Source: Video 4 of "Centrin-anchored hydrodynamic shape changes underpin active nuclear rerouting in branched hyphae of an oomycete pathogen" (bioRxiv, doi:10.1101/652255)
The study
The authors make fluorescent reporter lines of Phytophthora palmivora, a filamentous oomycete whose hyphae have many nuclei and no cross-walls, and film its nuclei by time-lapse confocal microscopy during cyst germination, plant infection and growth on agar.

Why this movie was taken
It is part of the description of nuclei during infection of living Nicotiana benthamiana leaves, here in hyphae differentiating haustoria (structures formed within plant cells; not labelled in the frames). The strain is LILI-td-NT, with no drug treatment mentioned. Red is cytoplasmic tdTomato, showing the hyphae; cyan is nuclear-localized mTFP1, showing nuclei (pale or white where bright or overlapping red); magenta is autofluorescence of plant plastids. Single panel, opening with a title card, then about ten distinct images. The legend says one frame every 4 s, but the printed clock reads 76 s at frame 10, so the interval is uncertain; use the clock. Scale bar 10 µm.

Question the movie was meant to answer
Where are the nuclei relative to the hyphae and haustoria, what shapes do they have, and do their positions change over time?

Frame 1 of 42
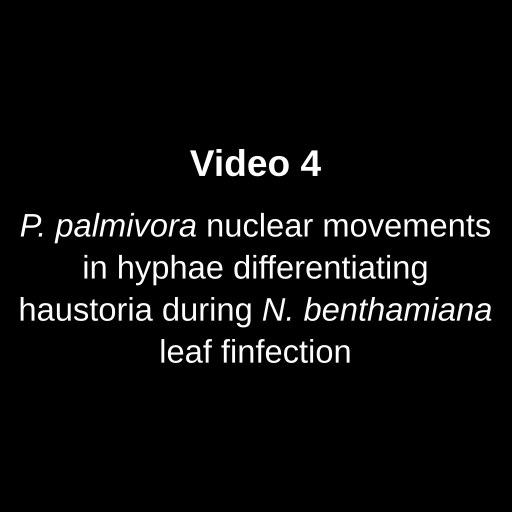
Phytophthora palmivora invades a leaf as a coenocyte: its hyphae lack cross-walls, so many nuclei share one continuous cytoplasm and could, in principle, travel along the whole tube. Cytoplasmic tdTomato fills and outlines the hyphae, nuclear-localized mTFP1 marks each nucleus, and plastid autofluorescence shows where the living Nicotiana benthamiana cells lie. From work on other Phytophthora infections, hyphae grow between host cells and push short side branches, haustoria, through the plant wall. The host plasma membrane is not broken but folds around each haustorium, creating an interface across which effectors are delivered and probably nutrients taken up.

In filamentous organisms generally, nuclei are moved by cytoskeletal motors and by bulk cytoplasmic flow, and they can deform when squeezed through narrow passages. The experiment asks whether nuclei stay in the hyphal trunk or enter haustoria, what shapes they take, and whether they shift over a minute or so. Nuclei drifting together would suggest flow, whereas independent or opposing movements would point to motors, though neither pattern alone is proof.

No hypha, nucleus or plant cell is visible yet. The title card announces only nuclear movements in haustorium-forming hyphae, so the starting state of the infection remains unknown.

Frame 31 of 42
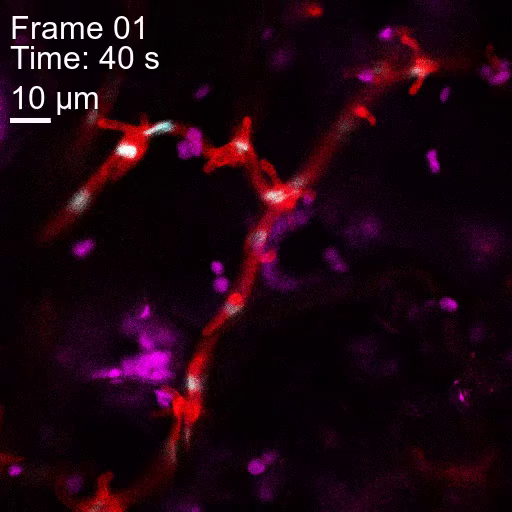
Phytophthora has already established a branched, haustorium-forming network in the leaf. Its nuclei sit in the trunk hyphae rather than in the short side projections. The trunk is about 4 µm wide, and finger-like or hooked outgrowths roughly 2 µm across, probably haustoria, carry tdTomato cytoplasm but no clear mTFP1 body. Several nuclei lie close to where these outgrowths or branches arise, while others are spaced about 10–20 µm apart along the trunk. Narrow necks may exclude nuclei, or motors and anchors may hold them in the trunk; this optical section could also miss a nucleus out of focus.

Nuclear shape appears to follow the space available: most are oval and about 3–5 µm long, but one in a thin connection beside a branched swelling is drawn out to about 7 µm, and two faint, slender nuclei lie in narrow connections below the lower branched swelling. All three shapes are consistent with squeezing or pulling. Plant plastids lie alongside some hyphae. This is the first image, with the clock at 40 s, so it shows no movement yet.

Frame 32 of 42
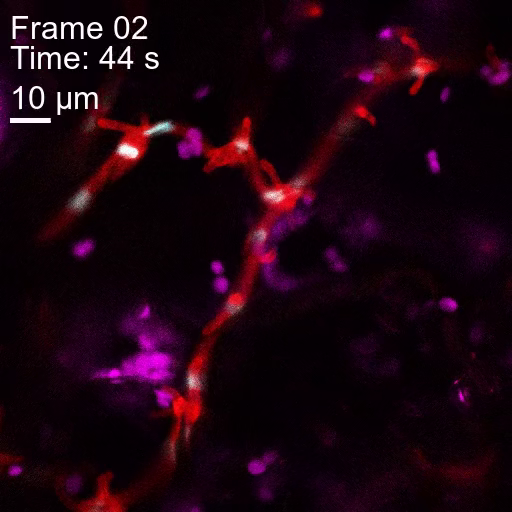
Phytophthora's trunk nuclei make a small, shared shift toward the central junction in these 4 s. The nucleus above the lower branched swelling, the one beside a round tdTomato-filled body midway along the trunk and the one just below the junction each advance about 0.4–0.5 µm, or roughly 0.1 µm/s, and a slender nucleus below the swelling moves by a similar amount. Each step is near the limit of what can be resolved, but they agree in direction while neighbouring plastids move by 0.1 µm or less, so sample drift does not explain them. Slow cytoplasmic flow or motors pulling one way are both possible.

Rapid streaming at even 1 µm/s would have carried a nucleus about 4 µm, so no such flow is sweeping these nuclei along. The drawn-out nucleus in the thin connection keeps its length and has not recoiled or slid onward, which suggests a sustained constraint rather than a quick passage. The probable haustoria still show no clear mTFP1 body.

The clock's advance from 40 to 44 s agrees with the stated 4 s interval.

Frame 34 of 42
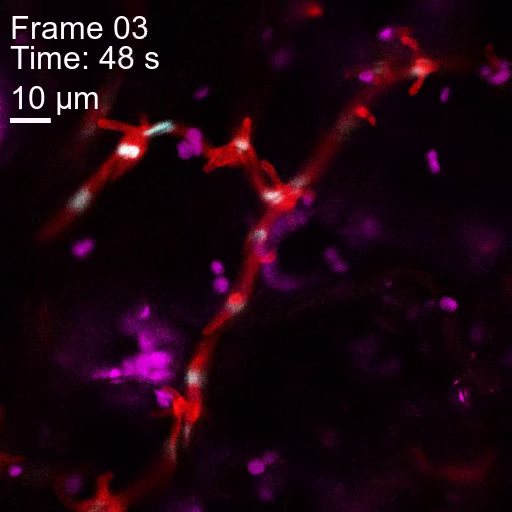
Phytophthora moves the nucleus above the lower branched swelling nearly 1 µm up the trunk, toward the central junction, in these 4 s (about 0.25 µm/s), roughly twice its previous step. It also looks slightly rounder. The nucleus beside the round tdTomato-filled body and the slender one below the swelling advance about 0.4–0.5 µm the same way, whereas the one just below the junction gains under 0.2 µm. Plastids beside the trunk barely move, so the hypha's contents are shifting rather than the sample. A shared direction with unequal steps fits slow flow past partly held nuclei, or motors pulling each nucleus at its own rate.

The drawn-out nucleus keeps its length, so its deformation has now lasted at least 8 s. The round body, possibly a haustorium seen end-on, has a nucleus at its edge and not clearly inside it. That fits nuclei staying near haustorial bases, though one optical section cannot prove exclusion.

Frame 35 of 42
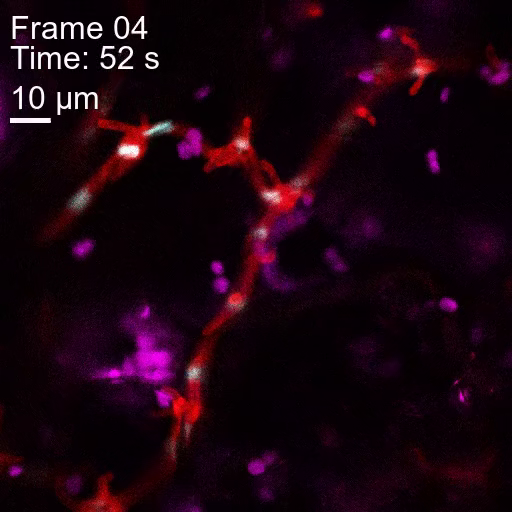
Phytophthora keeps its trunk nuclei moving toward the central junction, at different speeds. The nucleus above the lower branched swelling is fastest, advancing about 1.2 µm in these 4 s (0.3 µm/s). The nucleus beside the round tdTomato-filled body and the one just below the junction each gain about 0.5 µm, and the slender nucleus below the swelling about 0.4–0.5 µm. At the junction itself, a nucleus slides only about 0.25 µm, toward a side arm that leads away from the trunk.

Nearby plastids stay put, so sample drift cannot explain the shifts. Identical speeds would be expected of freely carried nuclei in an evenly wide tube, so the spread means either that flow passes nuclei which are held to different degrees or that motors pull them individually.

The drawn-out nucleus keeps its length, now for at least 12 s, and no nucleus visibly enters a probable haustorium.

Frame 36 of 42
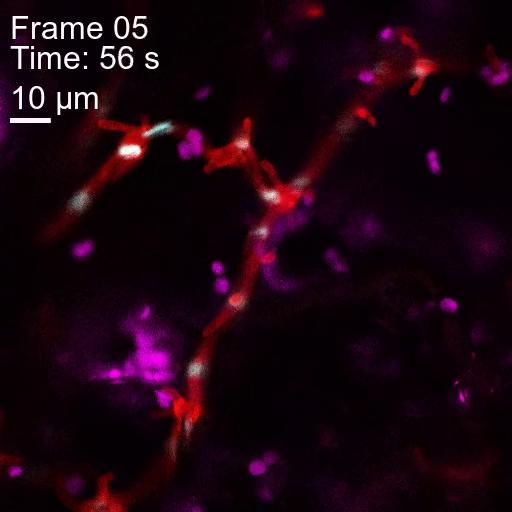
Phytophthora transports two neighbouring nuclei along its trunk at nearly the same pace. The nucleus above the lower branched swelling advances about 1 µm (0.25 µm/s), and the slender nucleus just below the swelling advances about 0.9 µm behind it, twice its previous step. Such persistent travel makes a brief tether recoil or focus change unlikely.

Ahead of them, the nucleus at the round tdTomato-filled body gains about 0.5 µm and the one below the central junction about 0.3 µm, against about 0.2 µm or less for plastids beside the trunk. The junction nucleus has now slid about 1 µm toward its side arm since 40 s, while a nucleus just beyond the junction draws its tail out and moves away along the other arm. Weak flow that runs up the trunk and divides at the junction would explain these directions; motors on tracks leading into each arm could too.

The drawn-out nucleus has now kept its length for at least 16 s. The travelling nucleus's mTFP1 overlaps the round body in this view, so it may be passing behind or in front; the other probable haustoria show no mTFP1 body.

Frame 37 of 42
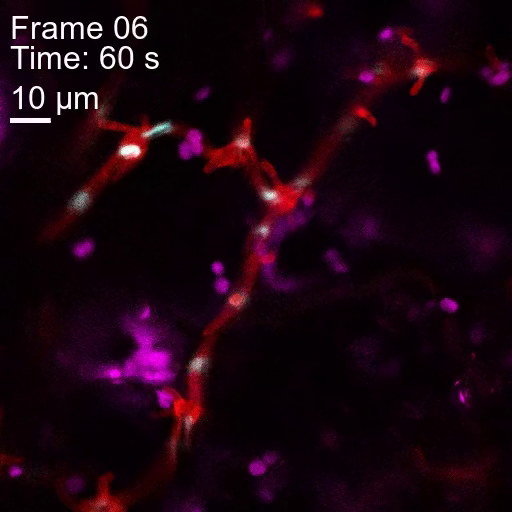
Phytophthora carries the nucleus above the lower branched swelling further up its trunk, now by roughly 1.4 µm in 4 s (about 0.35 µm/s), its largest step so far. The nucleus ahead, at the round tdTomato-filled body, gains only about 0.5 µm, so the gap between them has closed from about 21 to 19 µm since 40 s.

Behind the moving nucleus, the slender nucleus advances almost 1 µm again and its mTFP1 signal brightens at its leading end, just below the swelling, as it edges in. Part of the brightening may be the nucleus coming into focus, but its steady displacement is real movement. Two nuclei travelling alike for 8 s fit weak local flow or shared tracks; the slower ones ahead would then be partly held, or pulled less strongly.

The nucleus below the central junction gains another 0.4 µm. The drawn-out nucleus has kept its length for 20 s, with a creep of only about 0.6 µm toward its own branched swelling. No nucleus visibly enters a probable haustorium, although the one at the round body overlaps it in this view.

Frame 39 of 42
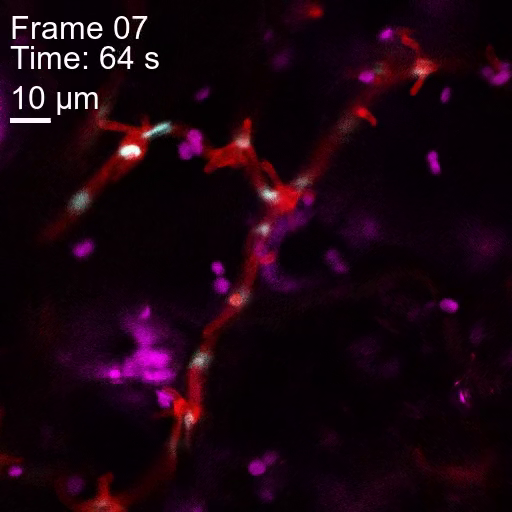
Phytophthora keeps moving the nucleus above the lower branched swelling up the trunk, by about 1.2 µm in 4 s (0.3 µm/s). It has gone the same way in every interval since 40 s, adding up to about 6 µm, more than one nuclear length.

Behind it, the slender nucleus advances another 0.7 µm, and its brighter, rounder leading end now lies inside the swelling. It may be relaxing at its front as it leaves a narrow passage. Two nuclei travelling the same way in one stretch of hypha fit either shared cytoskeletal tracks or weak local flow.

Nuclei further along the trunk move more slowly: the one at the round tdTomato-filled body gains just over 0.4 µm and the one below the central junction about 0.3 µm. The first now overlaps the round body almost completely, yet has moved steadily along the trunk, so it is probably passing behind or in front of a projection that points toward or away from the viewer, rather than entering it. The drawn-out nucleus has kept its length for 24 s while creeping less than 1 µm in all.

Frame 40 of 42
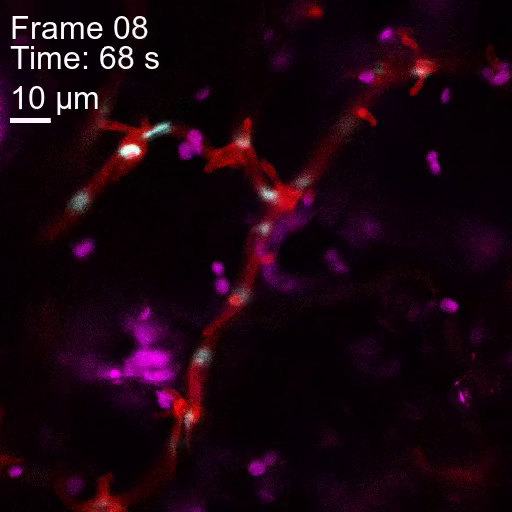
Phytophthora keeps transporting the nucleus above the lower branched swelling, which advances about another 1 µm up the trunk in 4 s (roughly 0.25 µm/s), for a total of about 7 µm since 40 s.

The slender nucleus behind it gains only about 0.3 µm, with its bright end still in the swelling, so the two now travel unequally. That weakens simple shared flow and favours nuclei being pulled or held individually, although the narrow passage into the swelling could be holding the follower back against weak flow.

Ahead, the nucleus at the round tdTomato-filled body advances roughly 0.7 µm and begins to emerge on the far side, while that body stays put. The nucleus below the central junction gains about 0.2 µm, a small step but again in the same direction. The drawn-out nucleus has kept its length for 28 s, and the finger-like and hooked probable haustoria still show no mTFP1 body.

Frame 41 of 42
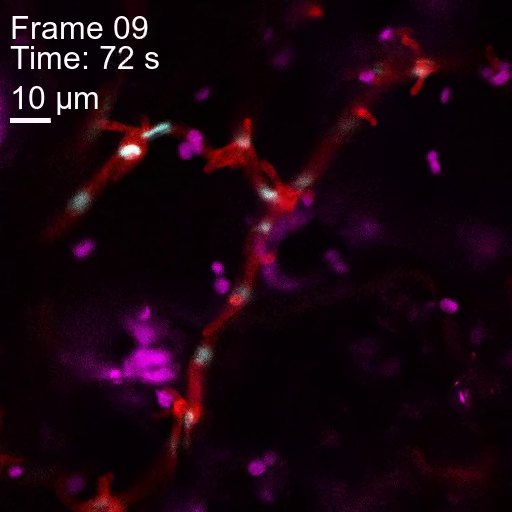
Phytophthora slows the transport of the nucleus above the lower branched swelling. In these 4 s it gains only about 0.4 µm up the trunk (roughly 0.1 µm/s), half its recent pace or less, though still in the same direction as every interval before. The next nucleus ahead is still about 18 µm away, so contact between them cannot explain the slowing. Motors may be engaging less steadily, local flow may be weakening, or the nucleus may meet more resistance as the trunk narrows just ahead.

The slender follower has already stopped, with its leading end in the swelling. The nucleus at the round tdTomato-filled body advances about another half micrometre and now lies mostly past that body, and the one below the central junction gains about 0.3 µm, so both keep their earlier, slow pace. The stretch near the swelling is therefore slowing before the stretch nearer the junction. A single flow fading everywhere at once would not predict that, unless the swelling's narrow passages hold these nuclei more firmly.

The drawn-out nucleus has held its length for 32 s, and no nucleus visibly enters a probable haustorium.

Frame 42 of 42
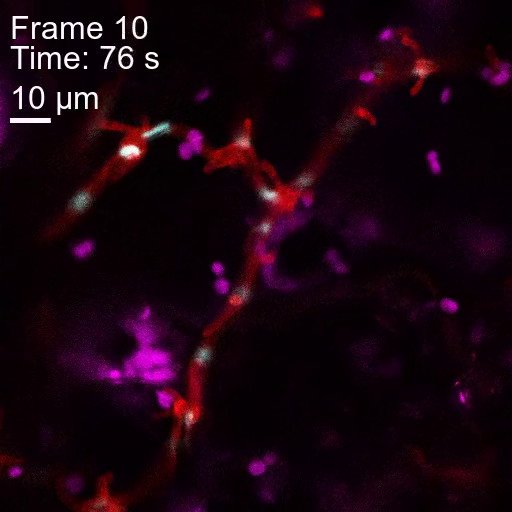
Phytophthora has now stopped the nucleus above the lower branched swelling, which makes no measurable advance in these 4 s after travelling about 7.5 µm up the trunk. The slender follower stays at rest, and the nuclei past the round tdTomato-filled body and below the central junction, which were still creeping, also stop, so the slowing has become a pause along the whole trunk.

A run followed by a pause fits motors releasing or stalling on cytoskeletal tracks. Because all four nuclei come to rest within about 8 s of each other, a weak local flow dying away fits too, and this movie cannot separate the two.

The drawn-out nucleus has kept its length of about 7 µm for the full 36 s, so its deformation is a sustained state here, probably set by confinement or steady tension. One nucleus has moved about 1 µm to the base of a finger-like projection above the central junction without extending into it. Across the movie, nuclei sit in hyphae, often near probable haustoria, and none visibly enters one, though 36 s and one optical section cannot rule out entry.

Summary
Phytophthora palmivora grows through the leaf as one branched tube of shared cytoplasm, so its nuclei can be stationed or moved without crossing cell walls. From 40 to 76 s, nuclei sat in hyphae, and the finger-like and hooked probable haustoria held tdTomato cytoplasm but no mTFP1 body. In the left hypha, nuclei stayed within about 1 µm of their starting places, including one drawn out in a thin connection. Along the central trunk, all nuclei moved toward the junction from the first interval. The nucleus above the lower swelling travelled about 7.5 µm, fastest between 44 and 68 s (up to 0.35 µm/s), the slender follower about 4 µm, the nucleus passing the round tdTomato-filled body about 4 µm and the one below the junction about 2.5 µm. All had stopped by 76 s.

Beyond the junction, one nucleus moved about 2 µm out along the far arm and the junction nucleus about 1.5 µm toward the side arm. Nearby plastids shifted by about half a micrometre or less. Weak flow that divides at the junction is therefore plausible, although motors remain possible.

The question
The movie answers this partly. Nuclear shape and movement are clear: nuclei are mostly oval and 3–5 µm long, but narrow passages contain elongated ones (about 7 µm in the thin connection, frames 31–42). Positions change throughout the trunk, best seen by comparing frames 31, 36, 40 and 42, while the left-hand nuclei nearly stay put. Nuclei lie in hyphae, several near haustorial bases or branch points, and none visibly enters a probable haustorium. Exclusion is less certain, because haustoria are identified only by shape, one optical section can miss a nucleus, and 36 s is short. One nucleus overlapped the round body in view (frames 36–39) but continued past it. Frame 1 is only a title card.

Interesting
1. Trunk nuclei moved in one direction by unequal amounts, and the follower stopped before the nuclei nearer the junction. This could mean weak flow past partly held nuclei, or motors on shared tracks. I am confident of the movement, not the cause. Tracking inert cytoplasmic particles alongside nuclei, with actin or microtubule inhibitors, would separate these.

2. One nucleus stayed elongated for 36 s in a connection with little visible tdTomato around it, creeping about 1 µm toward its swelling, while the follower's leading end brightened and widened as it entered another swelling. Confinement probably shapes both, and the slow one might partly plug its passage. The plug is a guess; z-stacks and tdTomato photobleaching beside it would test it.

3. One nucleus shifted only about 1 µm, to a projection's base, whereas another passed the round body, possibly a haustorium. Nearness may therefore not mean anchoring. I am moderately sure of the contrast; a haustorial marker and longer three-dimensional tracking could measure dwell times.

